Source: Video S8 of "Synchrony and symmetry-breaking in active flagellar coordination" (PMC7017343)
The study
The author uses high-speed light microscopy to compare how single-celled algae with 2, 4, 8 or 16 flagella move and coordinate them, in free-swimming cells and in cells held on micropipettes.

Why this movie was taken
It is part of the description of swimming in Pyramimonas octopus, a unicellular alga with eight flagella that emerge from the anterior of the cell. A free-swimming cell is filmed in a single panel. The image is greyscale transmitted light; no fluorescent marker is described, and no treatment or mutant is mentioned for this movie. Free-swimming cells in the study were imaged at kilohertz rates. The clock printed in the frames runs from 0 to 270 msec over 271 frames, about 1 ms per frame. A black scale bar is at top left; its length is not given in the available text.

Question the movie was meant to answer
How do the cell body and the flagella move while this alga swims freely, and does the orientation of the cell change along its path?

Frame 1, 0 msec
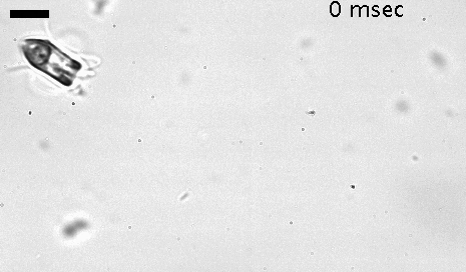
Pyramimonas octopus is a green alga that swims with eight flagella rooted in a pit at its anterior end. In each flagellum, dyneins slide the microtubule doublets of the axoneme past one another, bending it in repeated strokes. At this scale viscosity dominates, so the cell cannot coast; it moves forward only if its strokes are asymmetric in time. In related algae, contractile fibres linking the basal bodies help set which flagella beat together, and many flagellates spin about their long axis as they swim, which turns their path into a helix. The movie asks how the eight flagella drive this body, and whether the body turns or tilts along its path.

The cell lies obliquely, with its blunt, lobed anterior toward the lower right and its tapered posterior toward the upper left. The dark lobes are probably arms of the cup-shaped chloroplast, and the round body in the posterior is probably the pyrenoid with its starch sheath. The flagella bend into loops just outside the anterior, and fine filaments beside the flanks and posterior suggest that some sweep back along the body. Not all eight can be counted, as several overlap or lie out of focus. One frame cannot show the beat phase, speed or swimming direction.

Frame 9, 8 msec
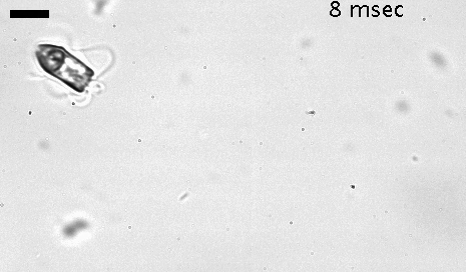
The cell is swimming anterior first, with its flagella leading, and it accelerates: it more than doubles its speed to over 30 body lengths per second by 7 ms. It advances about a fifth of its body length in 8 ms, with no visible backward slip. Its long axis hardly tilts, and the path runs slightly oblique to it.

The flagella do not act as one. A loop at the anterior at 0 ms opens and slips back along one flank by about 4 ms, while a second emerges from the anterior and expands into the wide arc now beside the cell. On the opposite side, tighter loops form at the anterior from about 5 ms. Bends probably start near the base and travel toward the tip, pushing fluid backward and drawing the body forward; staggering them among flagella could help keep thrust from lapsing. A full beat of one flagellum cannot yet be followed.

The chloroplast lobes also change appearance, which suggests a slight roll about the long axis, though a shift in focus could do the same.

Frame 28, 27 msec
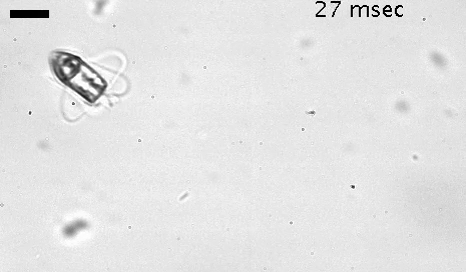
The cell keeps swimming anterior first, but its thrust now looks pulsed. It slows from about 9 ms, nearly stops at 15–17 ms and creeps until about 21 ms, as flagella stretch back along the body or bunch at the anterior. It then speeds up strongly to 27 ms as new loops open on both flanks. With almost no inertia, the body's speed follows the momentary balance of flagellar forces, so my suggestion that staggering keeps thrust steady needs qualifying: the strokes are partly grouped.

The wide arc seen at 8 ms moves rearward and unrolls toward its tip between 14 and 16 ms, leaving the flagellum trailing close to the flank by 18–21 ms. This supports base-to-tip bend propagation. A similar arc is back at 27 ms, so a cycle may take roughly 20 ms, although it could belong to another flagellum.

The chloroplast pattern shifts progressively into a lengthwise dark band that moves sideways across the body, strengthening the case for a slow roll, while the long axis tilts by only about 5°.

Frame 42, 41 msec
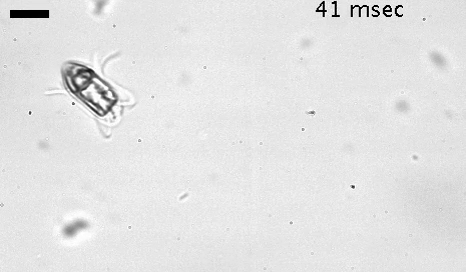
The cell completes a second pulse of thrust, advancing about a quarter of its body length, anterior first. It moves fastest at about 28 ms, as wide bends sweep back along both flanks, and slows as those flagella unroll. From about 34 ms it holds a modest pace of roughly 12 body lengths per second without stalling. The fast phases at 7 and 28 ms lie about 21 ms apart, supporting the earlier cycle estimate, a little under 50 beats per second.

Opposite flanks behave alike. On each, two flagella carry rearward bends with one slightly ahead of the other, and their distal ends straighten and swing outward near the posterior. By 39–41 ms their proximal parts lie against the body while new bends form at the anterior, so the next stroke starts before the last bend has left the tip. Such near-mirror timing, probably set at the basal bodies, would balance sideways forces, in keeping with the nearly constant heading.

The chloroplast pattern changes little here, so any roll is slow or uneven.

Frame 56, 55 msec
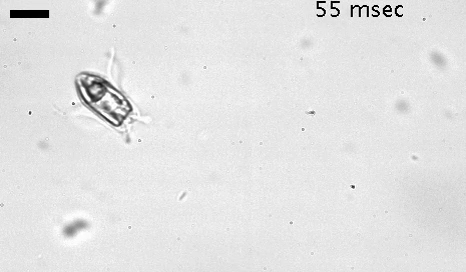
The cell delivers a third pulse of thrust, again advancing about a quarter of its body length anterior first. It moves slowly until about 44 ms, runs fastest at about 46–50 ms, and nearly stalls by 54–55 ms. The fast phase comes some 20 ms after the one at 28 ms, which strengthens the estimate of a little under 50 beats per second.

On both flanks, loops at the anterior widen into arcs and travel rearward by 48–50 ms, then unroll, leaving the distal parts splayed outward near the posterior. The fastest travel coincides with these broad, rearward-moving bends, so they probably provide most of the thrust. As they straighten, other flagella, or their proximal parts, fold into short forward-projecting hairpins at the anterior, probably preparing the next stroke. Forward-moving parts in this phase could add drag and help cause the stall.

The heading stays nearly constant. Dark chloroplast bands shift toward one flank around the presumed pyrenoid, as expected of slow roll more than of a small focus change.

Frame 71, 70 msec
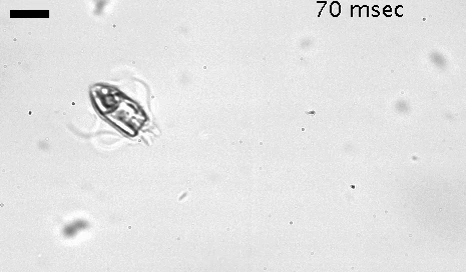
The cell passes from recovery into a fourth pulse of thrust. It moves slowly until about 64 ms, then speeds up as bends open on both flanks and is fastest at 67–69 ms, about 20 ms after the previous fast phase. It again gains about a quarter of a body length, with almost no change in heading. Its chloroplast bands keep shifting gradually toward the same flank, compatible with a slow roll.

The splayed tips near the posterior are drawn inward and forward from 55 to 62 ms as new loops grow from the anterior on the same flanks. Each tip and loop probably belong to one flagellum, whose distal part slides close to the body, where drag is low, while its proximal bend forms. By 65–70 ms the loops become broad rearward-moving arcs, and one tip swings outward again.

Other flagella, or their proximal parts, still project forward at the anterior during the fastest travel, so such projections alone cannot explain the earlier stall; loss of the broad rearward bends is more likely.

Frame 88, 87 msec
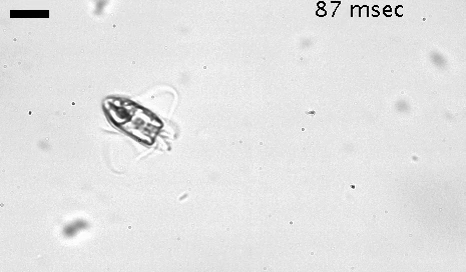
The cell finishes its fourth pulse of thrust and begins a fifth, and its heading is now turning. It travels quickly until about 75 ms, creeps at 78–81 ms, then speeds up to 87 ms, gaining another quarter of a body length. The new fast phase again begins about 20 ms after the last, so the rhythm holds.

The rearward bends on both flanks unroll by 76–78 ms, leaving tips splayed near the posterior. As these tips draw in, the short forward hairpins at the anterior open into loops, widen and move rearward by 84–87 ms, which fits their role as the start of the next stroke.

The long axis tilts by roughly 7°, while the path so far bends the same way by only a few degrees. The new bends differ in shape, a broad arch on one flank and an open hook on the other, so uneven sideways force is possible. The chloroplast pattern changes too, so a roll that starts a helical turn is another explanation.

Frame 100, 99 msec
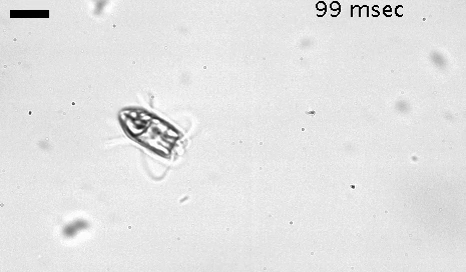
The cell completes its fifth pulse of thrust and is slowing by the end, having gained nearly 0.3 of a body length anterior first. The pulse is longer than earlier ones and double-peaked: the cell is fast at 88–90 ms, dips only slightly at about 92 ms as the wide bends unroll, is fast again at 94–96 ms, then slows to 99 ms.

Despite their different shapes at 87 ms, the bends on opposite flanks unroll almost together, leaving splayed tips by 93 ms that draw inward by 99 ms. On one flank a second, lagging arch follows close to the body. Meanwhile paired hairpins emerge at the anterior and lengthen into loops by 97 ms. Thrust therefore continues while the older tips are recovering, so overlap with the lagging flagella probably prolongs this pulse.

The turn pauses: the long axis stays nearly steady. The chloroplast pattern still changes, compatible with slow roll.

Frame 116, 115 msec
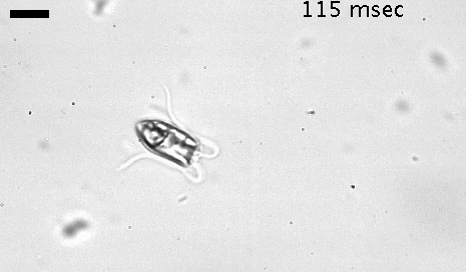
The cell lapses, then delivers another strong pulse of thrust, gaining about 0.3 of a body length anterior first. It creeps from 99 to 104 ms, slowest at about 101 ms, travels fastest at roughly 108–111 ms and slows by 115 ms.

The lapse is informative: a broad bend on one flank is still travelling rearward then, yet the cell hardly advances. This weakens my suggestion that stalls simply reflect loss of broad rearward bends; one such bend is apparently not enough, especially while other flagella recover. A second loop follows on that flank and becomes a wide arch by 107 ms, as an open hook develops opposite. Thrust returns as both sweep back, and they unroll almost together, leaving splayed tips by 115 ms. Near-mirror hairpins already project from the anterior for the next stroke.

The fast phase comes about 21 ms after the start of the previous one, so the body keeps its rhythm even though the visible bends arrive less regularly. Flagella above or below the plane of focus probably supply part of each pulse. The long axis tilts by a few degrees; the presumed pyrenoid becomes more clearly outlined, compatible with slow roll or changing focus.

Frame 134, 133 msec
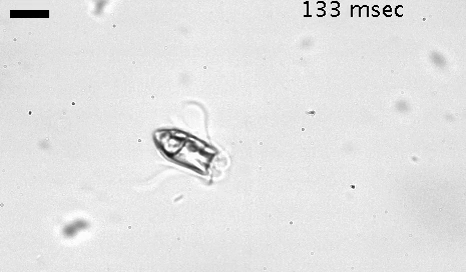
The cell creeps through the end of one beat and then delivers a single strong pulse, gaining about 0.3 of a body length anterior first. It is slowest from about 118 to 123 ms, gathers speed after 125 ms, and is fastest at 130–132 ms, roughly 20 ms after the previous fast phase.

Each flank carries two successive bends. The hairpins of 115 ms widen into arcs by 121 ms and unroll by about 127 ms, while a second loop follows roughly 6–9 ms later and sweeps rearward as the body accelerates. On one flank the second loop images dark where the first was bright, so it probably belongs to another flagellum at a different depth. This strengthens the case for flagellar groups beating out of phase. The first bends accompany the slowest travel despite their breadth, perhaps because the flagella bunched at the anterior oppose them, or because unseen flagella are then recovering.

The heading stays nearly constant, and the chloroplast pattern shifts only slightly, so any roll remains slow.

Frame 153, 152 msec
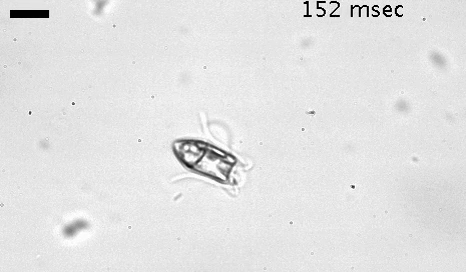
The cell keeps swimming anterior first, gaining about a third of a body length, but its two flanks no longer stroke together. It slows steadily after 137 ms, creeps at about 142–147 ms, then accelerates sharply to a fast phase at 151–152 ms, some 20 ms after the last.

Hairpins start on both flanks at 136 ms. On one, the bend widens by 139 ms and sweeps rearward at 142 ms; on the other, it forms a full arch only at 144–146 ms, when the first has already unrolled. This lag of several milliseconds shows that near-mirror timing is not fixed. The long axis tilts by about 3–5° by 140 ms, away from the flank that strokes first, and swings partly back by 152 ms as the other flank finishes. Unequal sideways forces probably contribute, though roll could too.

The full arch at 146 ms again brings little advance. Speed returns as a second arch follows on the same flank and new hairpins open at the anterior, supporting beating in staggered groups.

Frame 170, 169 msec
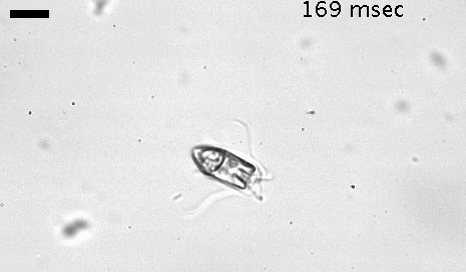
The cell comes off its peak into a slower stretch, gaining slightly over a quarter of a body length anterior first. It is fastest at about 152 ms, falls to a moderate pace by 155–158 ms, is slowest at about 163–165 ms, and is picking up again by 169 ms. Even its slowest travel, about 11–12 body lengths per second, is faster than the near-stalls of earlier beats, so thrust from successive flagella probably overlaps more here.

The flank with hairpins at 152 ms carries one bend rearward by 158–160 ms, while a second loop opens behind it, becomes wide by 163 ms and unrolls by 169 ms. Opposite, a similar loop grows from the anterior and lags this second bend by only a few milliseconds, so near-mirror timing is partly restored. The widest loops coincide with the slowest travel, so breadth of the visible bends alone does not predict thrust; flagella at other depths probably contribute.

The heading changes by only a few degrees. The chloroplast lobes and presumed pyrenoid progressively change outline, compatible with slow roll or changing focus.

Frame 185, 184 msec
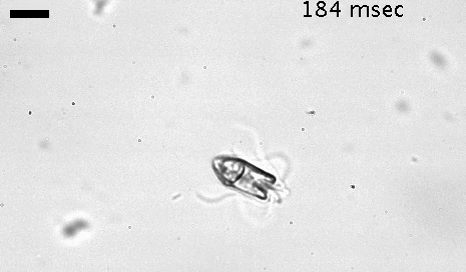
The cell delivers another pulse of thrust, gaining about a third of a body length anterior first. It accelerates to about 30 body lengths per second at 172–174 ms, some 21 ms after the last fast phase, then slows in steps to less than half that by 184 ms, without stalling. The fast phase comes when the splayed tips are still being drawn in and the hairpins at the anterior are just opening; the cell is already slower when the widest arcs sweep rearward at 179–182 ms. Flagella outside the plane of focus therefore probably provide much of this push.

Each flank carries two successive bends. The first become broad arcs by 179 ms and unroll into trailing tips by 184 ms, while a second pair follows several milliseconds behind. On each flank the leading and following bends differ in contrast, supporting separate flagella at different depths.

Near-mirror timing has largely returned, and the long axis holds nearly steady, in keeping with balanced sideways forces. The changing cleft between the chloroplast lobes remains compatible with slow roll.

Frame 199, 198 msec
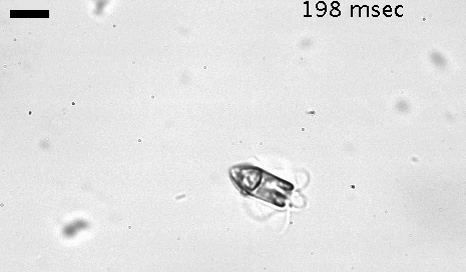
The cell keeps swimming anterior first without stalling, gaining slightly over a quarter of a body length, but its thrust is again uneven: it moves slowest until about 186 ms and fastest at 193–196 ms. The fast phase comes as new loops open on both flanks while an older tip is still recovering.

That recovery is clear here. The splayed tip on one flank shortens and disappears toward the body by 191–193 ms, and the opposite one does so by 196–198 ms, each drawn in nearly along its own length. Sliding lengthwise meets less drag than sweeping sideways, so recovery probably costs the cell little backward force.

The following arches peak at about 186–189 ms and the next set is widening by 198 ms. With the leading arcs at 179 ms, this suggests flagellar groups roughly half a cycle apart within a cycle of about 20 ms.

The long axis tilts gradually by only a few degrees; slight sideways imbalance or slow roll could explain it.

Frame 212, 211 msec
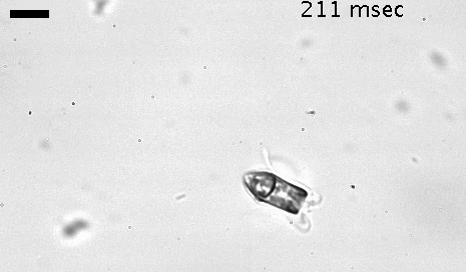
The cell keeps swimming anterior first, gaining slightly over a fifth of a body length without a full stall. It speeds up a little at 201–202 ms, is slowest at about 207–208 ms, and is accelerating into the next pulse by 211 ms.

One flagellum now shows most of its stroke. Its loop at the anterior opens outward at 200 ms, becomes a tall arch at 202 ms, slides toward the posterior by 204 ms and straightens into a splayed tip at 207 ms. That tip then shortens toward the body, so the rearward stroke takes some 7–9 ms and the rest of the roughly 20 ms cycle is left for recovery. The tall arch coincides with only a small rise in speed, so this flagellum is probably not the main source of thrust at that moment.

A fainter arch follows about 6–8 ms later on the same flank, supporting flagellar groups out of step with one another. The opposite flank leads by a few milliseconds, and a new hairpin has opened there by 211 ms.

Heading barely changes, but the cleft between the chloroplast lobes closes, compatible with slow roll or changing focus.

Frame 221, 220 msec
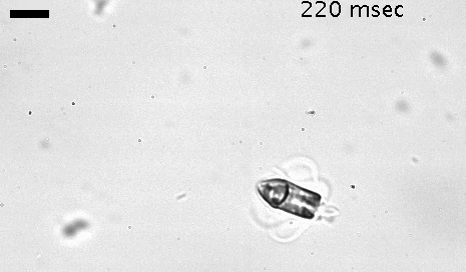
The cell delivers a new pulse of thrust and turns slightly as it does so, gaining a little over a fifth of a body length anterior first. It is already accelerating at 211 ms, is fastest at about 213–217 ms, and slows to about half that speed by 220 ms.

The flank that led at 211 ms strokes first. Its hairpin lengthens by 214 ms and sweeps rearward as a broad arc from 216 ms, while the opposite flank still draws in an old tip and forms a comparable arch only by 218–220 ms. The long axis tilts about 3–4° away from the leading flank. This resembles the turn near 142 ms, strengthening the case that a few milliseconds of lag between flanks can steer the body, though roll may contribute.

A second bend follows on each flank, only about 3–4 ms behind on the leading one, so the spacing between groups is not fixed. Both flanks reach their widest arcs as the cell slows, so the visible arcs again do not mark the peak of thrust. The cleft between the chloroplast lobes reopens, compatible with slow roll or changing focus.

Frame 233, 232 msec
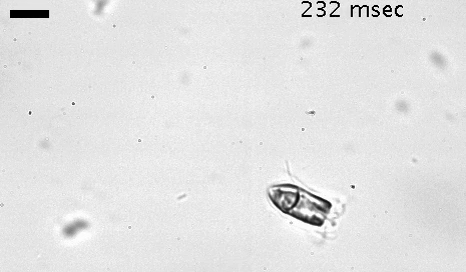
The cell winds down this pulse and turns back slightly, creeping anterior first by only about a fifth of a body length. Its advance is slow and fairly even, with no strong surge but no complete stall either, so the strokes finishing here probably give just enough thrust to offset drag from recovery.

The leading flank finishes first: its arc unrolls into a splayed tip by 226 ms, which is almost withdrawn by 230 ms. The opposite flank still carries an open arch at 226 ms, straightens it by 230 ms and is only starting to draw in the tip at 232 ms, so the lag of a few milliseconds persists. The long axis tilts back by about 4°, mostly by 226 ms and away from the later flank. This fits lag-driven steering whose turns partly cancel within a beat, though roll could contribute.

Meanwhile, the forward hairpins at the anterior separate by 224 ms, and small loops open on both sides by 230–232 ms, probably beginning the next stroke.

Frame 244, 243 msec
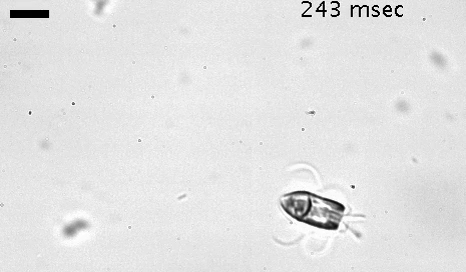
The cell begins another beat with a push and a clear turn, gaining about a fifth of a body length anterior first. It moves fastest at about 235–237 ms, as loops grow outward from the anterior and the last old tip is drawn in. It then slows by 239–241 ms as wide arcs sweep rearward along both flanks, and recovers slightly by 243 ms. Broad bends again do not by themselves predict speed. The two straight processes that lengthen ahead of the cell from 238 ms, probably tight hairpins of other flagella, push forward into the fluid and may offset some thrust, although the cell is regaining speed when they are longest.

The flank that led the last beat again opens its loop first, by 1–2 ms, yet the opposite arc reaches the posterior slightly sooner, so neither flank leads throughout the stroke. The long axis tilts by about 7° away from the flank that opens first. Flank timing could contribute, but so large a turn with so small a lag suggests that roll or flagella at other depths also matter.

A second loop follows about 3–4 ms behind on the flank that opens first and is less distinct opposite, so bends on one flank can follow each other closely.

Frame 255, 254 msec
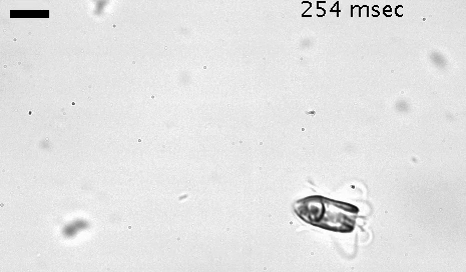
The cell passes from one beat to the next without stalling, gaining a little over a fifth of a body length anterior first. Its advance is fairly even, although the arcs of 243 ms have already straightened by 247–248 ms and their tips are then drawn in. The overlapping recovery and new loop formation probably keep the advance even.

On one flank, a second bend trails the first and is still a wide arch at 247–248 ms. It unrolls by 250 ms, and the two tips then withdraw almost side by side, so these flagella probably keep a short lag through recovery. The opposite flank's tips are mostly withdrawn sooner, in keeping with its lead.

The forward hairpins shorten and curl by 247–248 ms, then open into paired loops on both flanks by 252–254 ms. That is about 20 ms after the previous set opened, supporting the cycle estimate. The loop on the leading flank is longer again, and the long axis tilts about 3° further away from it, though roll could contribute.

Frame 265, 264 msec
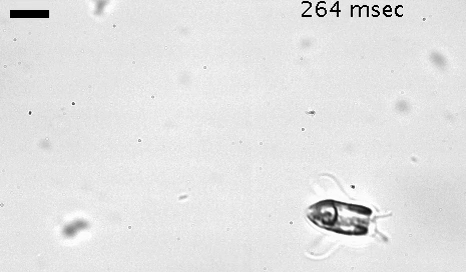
The cell spends most of its thrust early in this beat, slows, and is recovering by the end, gaining about a fifth of a body length anterior first. It moves fastest at about 256–258 ms, as paired loops widen on both flanks and the last old tips are drawn in, is slowest at 260–262 ms, and speeds up again by 264 ms.

Each flank again carries two bends: the leading arch crosses mid-body at about 257 ms, and the second, which opens behind it at the anterior, reaches a similar position some 4–5 ms later. As these second arches sweep rearward, two forward hairpins lengthen from the anterior from 259 ms and splay apart by 264 ms. They reappear about 20 ms after the similar pair at 238–243 ms, so they belong to the regular beat. They start to lengthen as the cell slows, but it regains speed while they are longest, so any braking by them is weak or brief.

The long axis tilts about 4° further in the same direction, although the second arches are now nearly matched between flanks. Slow roll or a helical turn may therefore contribute more than flank timing here.

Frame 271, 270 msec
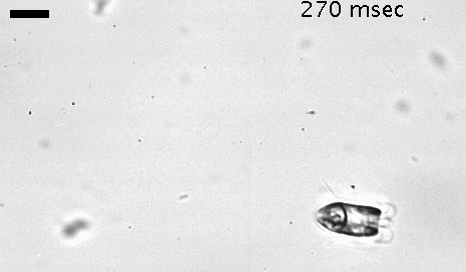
The cell is fast again as one stroke ends and the next begins, gaining about 0.15 of a body length anterior first in 6 ms. Its speed peaks at 266–268 ms, as the forward hairpins stop lengthening and curl at their tips, and slackens by 270 ms. By 268–270 ms the hairpins have opened into small loops on both sides of the anterior, roughly 16 ms after the previous set. They are therefore probably preparatory bends for the next stroke; whether their forward push brakes the cell remains unclear.

Meanwhile, the last arches straighten by 266–267 ms, and their tips withdraw toward the body, one flank slightly ahead of the other. Advance without a broad rearward arc in view again suggests that the opening loops, or flagella at other depths, contribute thrust.

The tilt of the previous 30 ms continues, by another 2–3° in the same direction, with the two flanks now closely matched. Heading does change along the path, but this short record cannot establish a helix.

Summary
*Pyramimonas octopus* swims anterior first. Each visible flagellum forms a bend at the anterior, carries it rearward past the body, straightens near the posterior and then draws its tip back in. Dyneins presumably drive this asymmetric cycle, which lasts roughly 20 ms; the rearward stroke takes about 7–9 ms (200–207 ms). Because viscosity stops the cell from coasting, its speed tracks the momentary balance of thrust and drag.

The cell covers nearly five body lengths in 270 ms, about 18 per second. Its speed pulses throughout, with fast phases about 21 ms apart (about 48 per second), for example at 7, 28, 48, 68, 110, 131, 152, 173, 194, 215, 236 and 257 ms. Until about 150 ms the cell often nearly stalls between pulses (16, 55, 79, 101, 119 and 144 ms); later the troughs are shallower, and from about 236 ms smaller pulses appear between the main ones. Mean speed stays similar. Flanks often stroke almost together, but lag by several milliseconds near 142 and 217 ms. Successive bends on one flank suggest staggered groups, with spacing from about 3 to 9 ms. In other work, this species' forward run is a synchronous breaststroke of diametrically opposed flagella (PMC7616082), also described as rotary (PMC9683786).

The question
The movie answers it partly. It clearly shows forward swimming by rearward-travelling bends on both flanks (70 and 220 ms), with splayed tips between strokes (152 ms).

Orientation clearly changes. In the image plane the long axis first tilts by about 10° one way until about 50 ms, then swings about 35° the other way by 270 ms, fastest at 70–87 ms and after 232 ms. The net change is about 25°. The path bends in the later direction by a smaller amount, roughly 15°, so the axis ends turned ahead of the direction of travel.

The body also appears to roll. Between 0 and 90 ms dark chloroplast bands move sideways across the body toward the same flank, by some 50° in 80 ms if they lie on a rounded surface, or between one and two turns per second. A focus change would not be expected to do this, and spinning about the long axis is known in this species (PMC7616082). Later the rotation is harder to follow. Neither a helix nor the full eight-flagellum sequence can be resolved.

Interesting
1. Visible strokes slip against the body's rhythm. Broad arcs accompany fast travel at 28, 48, 68 and 89 ms, but slow travel at 121–124, 144–146 and 163–166 ms. Strokes on the flank where they are easiest to count recur every 19 ms or so, against about 21 ms for the speed pulses. Roll may carry different flagella of a rotary gait through the plane of focus, or groups may drift in phase. I am fairly sure of the slip and unsure of its cause. Tracking all eight flagella in three dimensions, with end-on views, would test this.

2. Near 142 and 217 ms, the body tilts about 3–5° away from the flank that strokes first. Brief lags may steer the cell, but the largest late turn, after 232 ms, occurs with nearly matched flanks, so confidence is low. Correlating lag with turning over many beats, while measuring roll from two viewing angles, could separate these causes.

3. The troughs between pulses become shallower after about 150 ms without a clear change in mean speed. More even staggering of the flagella would redistribute thrust within the beat. I am fairly sure of the change and less sure of its cause. Forward hairpins are an unlikely explanation for the troughs, because they recur in most beats and accompany fast travel at 70, 90 and 170–172 ms. Flow mapping with tracer beads, plus force calculations from tracked flagellar shapes, could test it.

